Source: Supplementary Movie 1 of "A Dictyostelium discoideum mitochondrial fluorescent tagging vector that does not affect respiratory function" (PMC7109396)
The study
The authors build a plasmid, REMIT, intended as a mitochondrial marker for living Dictyostelium discoideum cells. It joins the N-terminal localization sequence (33 amino acids) of GcvH1, a mitochondrial glycine cleavage system protein, to the red fluorescent protein mRFPmars. They examine where the tagged protein goes and test whether expressing it alters mitochondrial load or respiration.

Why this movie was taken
It is part of the live-cell test of the marker and corresponds to Fig. 3. Wild-type (AX3) cells carrying REMIT are filmed without fixation on a confocal microscope, in a single plane. Left: phase contrast. Right: mRFPmars intensity in false colour, from black and purple (low) through orange to yellow-white (high); the colour bar runs from 3 to 170 grey levels. Colour shows brightness only, not different markers. The printed clock runs from 0.00 to 20.23 s, about 0.9 s per distinct image; the stated 5 images per second is probably playback speed. Scale bar 5 µm.

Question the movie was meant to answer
Where does the tagged fluorescent protein appear in a living cell, and what can be followed of its signal over time?

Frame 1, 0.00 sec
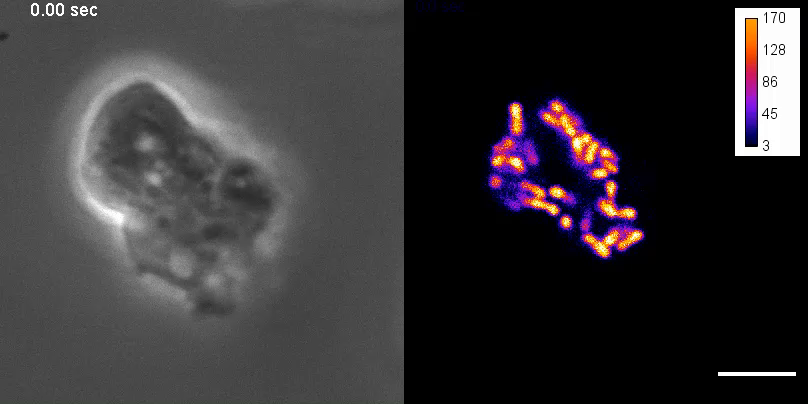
This is a living *Dictyostelium* amoeba, a wall-less, crawling cell that makes most of its ATP in its mitochondria. GcvH1 is the lipoyl-carrying H protein of the mitochondrial glycine cleavage system. It is encoded in the nucleus, so its N-terminal sequence must direct it into the organelle. In other eukaryotes such sequences thread proteins through the TOM and TIM translocases into the matrix, where they are usually cut off. REMIT tests whether the first 33 residues can carry mRFPmars along the same route, and whether single organelles can then be followed as they move, divide or fuse.

At the start, the marker is already concentrated in discrete bodies, from spots of about 0.6 µm to rods of about 2 µm, roughly half a micrometre wide, while the cytosol between them is nearly dark. That suggests efficient import with little protein left outside. The shapes fit the short, separate mitochondria known in this species (PMC4801864), and the bodies tend to coincide with phase-dark granules, as dense organelles should, though no second marker confirms their identity here. They form a loose ring around an unlabelled interior that holds at least two phase-light vesicles, so vacuoles fill part of it; the nucleus may share the space. They are nearly absent from the paler, vesicle-rich end of the cell. Fainter bodies probably lie partly out of the focal plane, so brightness alone does not report protein content.

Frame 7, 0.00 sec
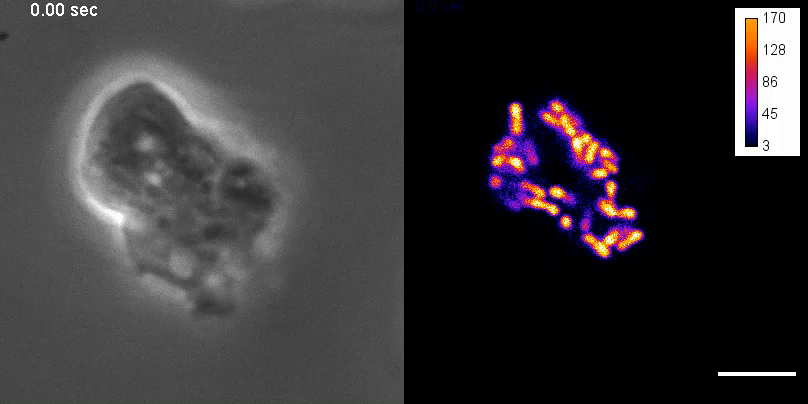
The cell has had no time to do anything here. The clock still reads 0.00 s and every labelled body keeps its shape, position and brightness, so this is the same recorded moment shown again. It says nothing about whether the presumed mitochondria are anchored or moving.

The held view does show where interpretation will be hard. Several rods along one flank lie side by side or meet at an angle, and in a single plane with light-microscope resolution, touching organelles look much like one branched or dividing organelle. Only later separation, or joint movement, could begin to tell these apart. The dark, rounded lobe on the cell's side also carries little marker, so phase-dense cytoplasm is not simply a map of the labelled organelles. That lobe may hold other contents, or its mitochondria may lie outside the focal plane.

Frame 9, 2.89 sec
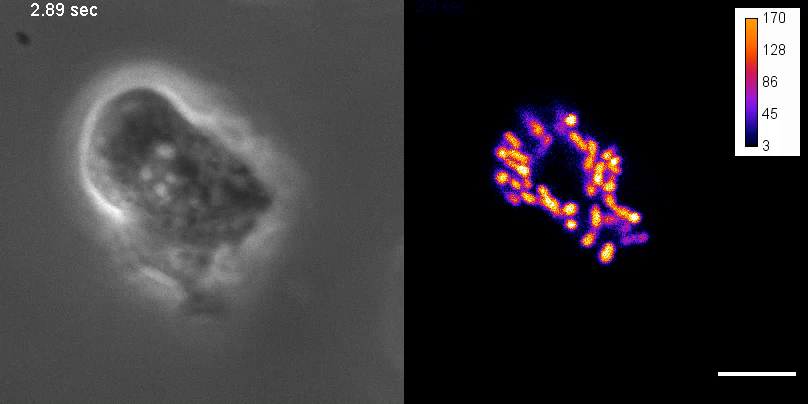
The amoeba is actively rearranging its interior: within about 3 s many of the presumed mitochondria have shifted or turned by a fraction of a micrometre to about a micrometre. They are therefore not rigidly anchored. The cell is also changing shape, its broad rounded end drawing in by roughly half a micrometre and its dark side lobe blending into the flank, so cytoplasmic flow probably carries some organelles. Their differing movements would also fit motor transport: in other *Dictyostelium* cells mitochondria average 0.11–0.17 µm/s, and slow by more than half when microtubules are removed (PMC4801864). At the pale end, two large phase-light vesicles seen at the start are no longer distinct. They may have discharged, but that end as a whole looks blurred, so it has more likely left focus.

The upright rod near the broad end has given way to a dim, blurred body, while faint bodies along one flank have become sharp. Import and bleaching are unlikely to cause such opposite changes so quickly; movement through the focal plane probably does. The angled cluster near the pale end now appears as separate bodies, hinting at neighbours rather than one branched organelle, though individual identities, and so fission, cannot be established across this gap. The cytosol stays dark, so the marker remains in its organelles as they move.

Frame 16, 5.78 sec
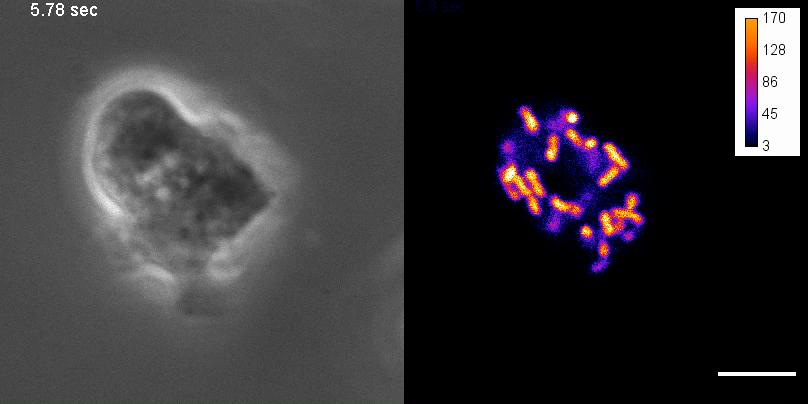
The amoeba keeps churning its cytoplasm, and the presumed mitochondria are reshuffled so thoroughly in 2.9 s that most cannot be matched one to one. Fewer now lie in the plane, and their total labelled area has fallen by about a fifth. Fusion could lower the count but should roughly conserve area, and the remaining rods are almost as bright as before, so bleaching is not the main cause either. Many have probably moved above or below the plane, leaving dim, blurred patches.

Movement is uneven. The bright spot near the broad end and the rod beside it have barely shifted, while the crowded flank now holds two rods meeting in a V. Bulk flow alone would not readily explain this; local tethering or motor transport might. The unlabelled centre persists and overlies several phase-light vesicles, so vacuoles occupy at least part of it, whether or not the nucleus also lies there. The V and the branched-looking cluster near the pale end could still be touching neighbours.

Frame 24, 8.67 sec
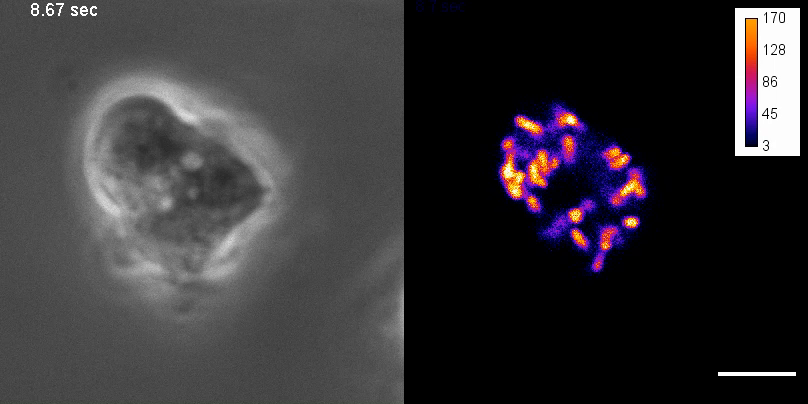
The amoeba keeps redistributing its presumed mitochondria while its outline changes far less: the broad end draws in by about 0.4 µm and the rest of the dark body nearly keeps its shape. Whole-cell displacement therefore cannot explain their motion. Near the broad end, a rod has apparently pivoted by about 35° almost in place. The bright spot beside it has hardly shifted, and a nearby rod, if it is the same one, has moved about 1 µm. Unequal turning and travel fit local forces, probably motors, tethers or collisions with vesicles, better than one uniform flow.

The V on the flank is gone, replaced by two short bodies side by side and a Y-shaped group farther along. The branched cluster near the pale end has also broken up. This supports touching neighbours, though fission during the gap cannot be excluded. On the opposite flank, other bodies have crowded together, so contacts both form and disappear.

The phase-light vesicles remain in the poorly labelled interior, as in every earlier view, but have been rearranged too; the largest, about 1 µm wide, is perhaps an endosome or contractile-vacuole bladder. The dark projection beyond the pale end has faded, through retraction or focus change.

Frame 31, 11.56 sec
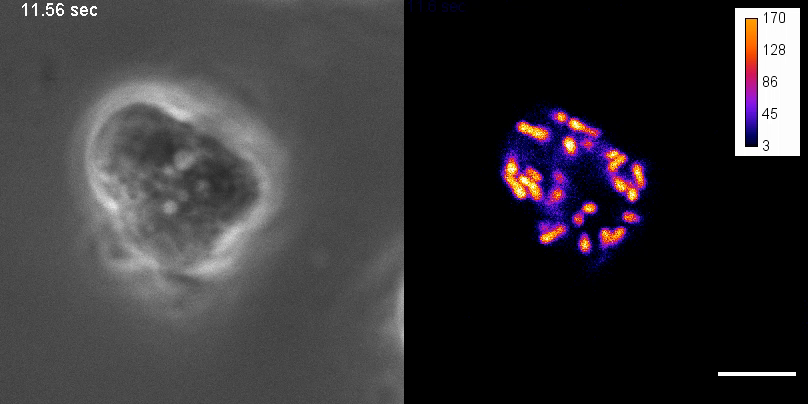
The amoeba draws in the pointed corner on its side by roughly half a micrometre and rounds off, while its broad end retreats by a similar distance, so the dark body is becoming more compact. Actomyosin tension in its cortex probably does this, though a small focus change could contribute. The presumed mitochondria next to that corner rearrange: the Y-shaped group opens into two or three short rods, while a pair nearby stays close together and barely shifts. The Y was therefore probably touching neighbours, although fission in the 2.9 s gap remains possible.

On the opposite side, crowded bodies now appear as near-parallel rods, and the inner cluster beside them has been replaced by dimmer bodies. Toward the pale end, a sharp, bright rod lies about half a micrometre from where a dim, blurred body had been. If they are the same organelle, it has moved into focus, as the earlier brightness changes suggested. The rod near the broad end shifts about 0.5 µm, much as the retreating cell edge does, so it is probably carried with the cytoplasm there. It also appears longer, about 2 µm instead of 1.6 µm, probably because it now lies flatter in the plane. The bright rods show no general dimming in this interval, and the cytosol stays nearly dark, so neither bleaching nor marker leakage is evident.

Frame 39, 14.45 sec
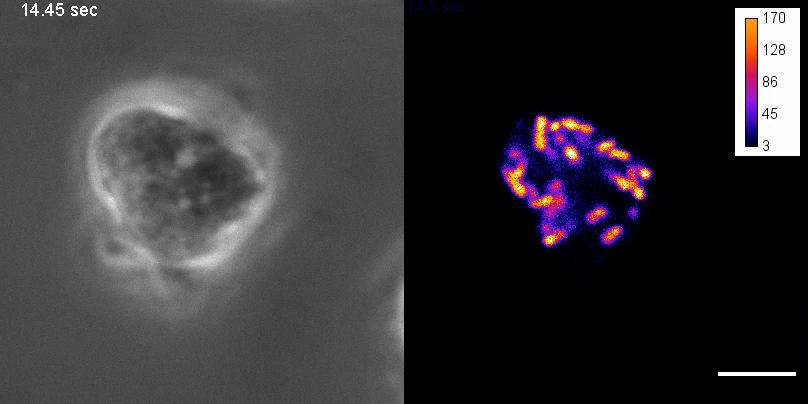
The presumed mitochondria keep turning and trading places, and the clearest case is the 2 µm rod near the broad end. It has swung through roughly 70° to stand upright while its centre moved only about half a micrometre and its length held. If it is the same organelle, it is behaving as a stiff body, probably turned by a motor pull or jostling, and it cannot be tethered along its whole length. A compact body farther inside has shifted by only about half a micrometre.

The side corner has become pointed again, and nearby organelles sit slightly farther out. It regains only part of the distance it lost, and the broad end draws in by another 0.4 µm, so a small shape fluctuation at the corner is superimposed on a continuing contraction of the dark body.

The parallel rods on the opposite side have separated into an angled pair and another rod. Toward the pale end, one arm of a V has vanished while the other stays put. Two spots have been replaced by one rod about 1.2 µm long, which could reflect fusion, close contact or a tilted organelle swinging into the plane; the gap hides which.

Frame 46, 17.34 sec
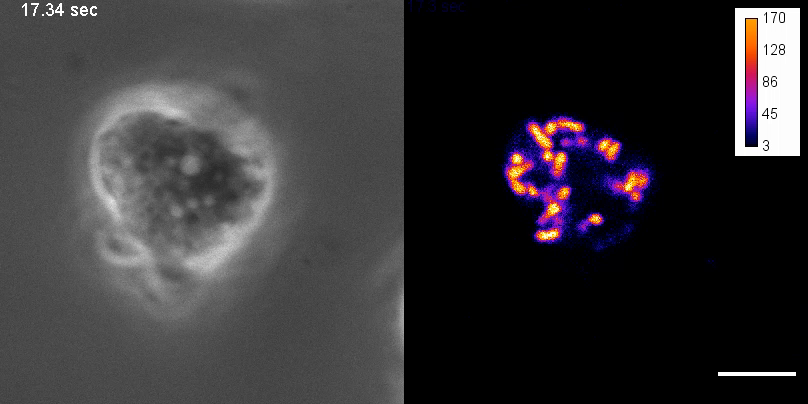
The amoeba keeps its cluster of phase-light vesicles in the interior, and the presumed mitochondria remain arranged around this zone. The vesicles overlie the nearly marker-free centre, as in earlier views, strengthening the view that vacuoles, probably endosomes or contractile-vacuole bladders, fill part of that space. The largest has shifted about 0.4 µm but is still about 1 µm across, as it was over the previous 9 s if it is the same vesicle. A bladder that was filling or emptying should change size, so neither is seen here.

The long rod near the broad end has tilted back by roughly 45° at nearly constant length, so it probably pivots back and forth rather than turning steadily. The compact body farther inside, slow over the last few views, appears to have shifted almost 1 µm and lengthened slightly into a short rod; if it is the same organelle, it was probably tilted relative to the plane.

On the flank, two end-to-end rods now lie side by side, while bodies at the corner, where the cell edge looks folded, have bunched into an unresolved clump, so fusion cannot be claimed. Toward the pale end, one rod has vanished, leaving only faint signal nearby, probably by leaving focus.

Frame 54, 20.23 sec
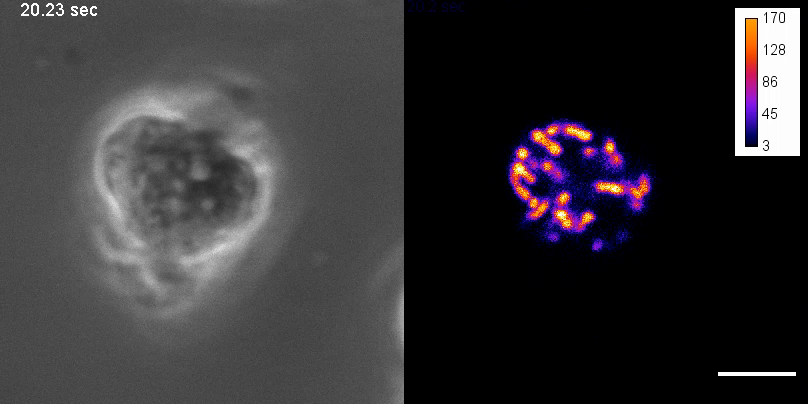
The amoeba now has a sharp presumed mitochondrion about 1.7 µm long between the side corner and the interior vesicles, where only dim signal lay beside the corner clump. It probably swung into focus or was pulled inward. It lies in dark cytoplasm beside the vesicles, so the marker-poor zone is neither fixed nor entirely vesicle-filled. The clump itself has opened into a dimmer V-shaped group, supporting close neighbours over a fused body, though fission remains possible.

The long rod near the broad end tilts another 10–15° at similar length. Its middle is about a quarter dimmer than its ends, but one view cannot establish a division site. On the flank, the side-by-side pair again lies end to end, one member blurred.

Over 20 s the broad end has drawn in by about 2 µm, and labelled bodies have almost vanished from the pale side, so the presumed mitochondria now occupy a rounder, more compact area. Labelled area in the plane has fallen by about a third, while the brightest bodies are only slightly dimmer. A cell rounding up into a thicker shape would lift organelles out of a fixed plane, which is probably the main cause, but some bleaching cannot be excluded because the brightest bodies sit near the top of the scale. REMIT has stayed in discrete, mobile bodies with the cytosol nearly dark. That supports stable organelle retention, but mitochondrial identity still needs an independent marker.

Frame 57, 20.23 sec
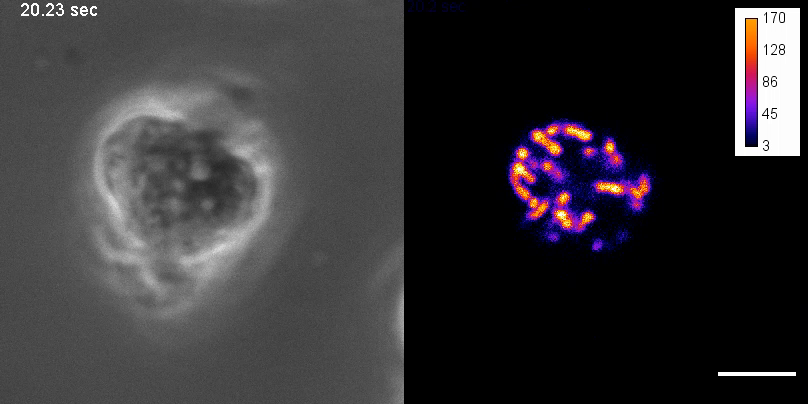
The amoeba and its presumed mitochondria have had no further time to move: the clock still reads 20.23 s, and every labelled body and vesicle is the same as before. This is the last recorded moment held on screen, so the stillness does not mean that the organelles have stopped or become anchored.

The dim-waisted rod near the broad end and the V-shaped group at the side corner therefore stay unresolved. Only later images could show whether the rod divides or the V separates. The movie also cannot tell whether REMIT alters respiration or mitochondrial load, which needs separate measurements.

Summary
The amoeba holds REMIT in short rods and spots, presumably mitochondria that imported it through the GcvH1 N-terminal sequence before filming began. Targeting is inferred from the steady pattern; import itself is not seen. At 0.00 s these bodies form a loose ring around a marker-poor interior that contains phase-light vesicles in every view. By 2.89 s many have shifted or turned, and by 5.78 s most cannot be matched individually. Between 11.56 and 20.23 s, one apparent 2 µm rod near the broad end swings upright, then tilts back at roughly constant length, while neighbours group and separate; a sharp rod appears beside the interior vesicles by 20.23 s. Meanwhile the broad end draws in steadily, about 2 µm over 20 s, and the dark body changes from elongated to rounder. Labelled area falls by about a third, probably mainly because organelles leave the focal plane as the cell rounds up. Cytoplasmic flow, motors, tethers and collisions could all contribute to the movement; the movie does not separate them. No fission or fusion is established. In other *Dictyostelium* cells each occurs about 0.8–0.9 times per minute per cell (PMC4801864), so about 0.3 events would be expected in 20 s.

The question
The tagged protein appears in discrete spots and rods, about 0.6–2 µm long, with little signal in the cytosol and none resolved as a continuous outline at the cell surface. This holds in every view from 0.00 to 20.23 s, so the movie shows punctate localization and retention clearly. The bodies also tend to coincide with phase-dark granules in all eight distinct images, which fits dense organelles. Movement is followed partly: 2.89 s shows rapid rearrangement, and 11.56, 14.45, 17.34 and 20.23 s show a rod apparently pivoting, but gaps of 2.89 s hide the paths. The brightest bodies dim only slightly; because they sit near the top of the scale, modest bleaching cannot be excluded, and the same marker dims over about a minute in the study's wide-field recording. The movie answers the question only partly, because mitochondrial identity lacks a second marker, a single plane loses organelles, and this is one cell.

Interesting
First, organelles differ in mobility: the long rod pivots, and from 5.78 s drifts inward with the retreating broad end, while neighbours travel or stay nearly still. This could reflect cytoplasmic flow with local tethering or motor pulls. I am fairly confident of the uneven motion, but not of the cause. In this species nocodazole mainly slows mitochondria, while latrunculin mainly reduces how many move (PMC4801864). Fast volumetric tracking with labelled microtubules, with and without those drugs, would test whether pivoting follows either rule.

Second, the presumed mitochondria withdraw from the pale end and largely avoid the pale zone beyond the corner, yet several lie under the bright rim on the opposite flank. A pale rim in phase therefore does not by itself mark a mitochondrion-free cortex; part of it may be halo. An actin-rich cortex might exclude organelles, or thin regions may lie at another focal height. Confidence is moderate for the pattern and low for exclusion. Z-stacks with an F-actin reporter, before and after latrunculin, would distinguish these.

Third, the dark cell body rounds by 11.56 s, when a loop-like structure is already visible beside the pale end; the loop persists at 14.45 and 17.34 s. This could be normal shape change, a bleb or macropinocytic cup, or stress from illumination. Confidence in any cause is low. Unlabelled cells, varied light dose, and dextran uptake with a membrane reporter would help.

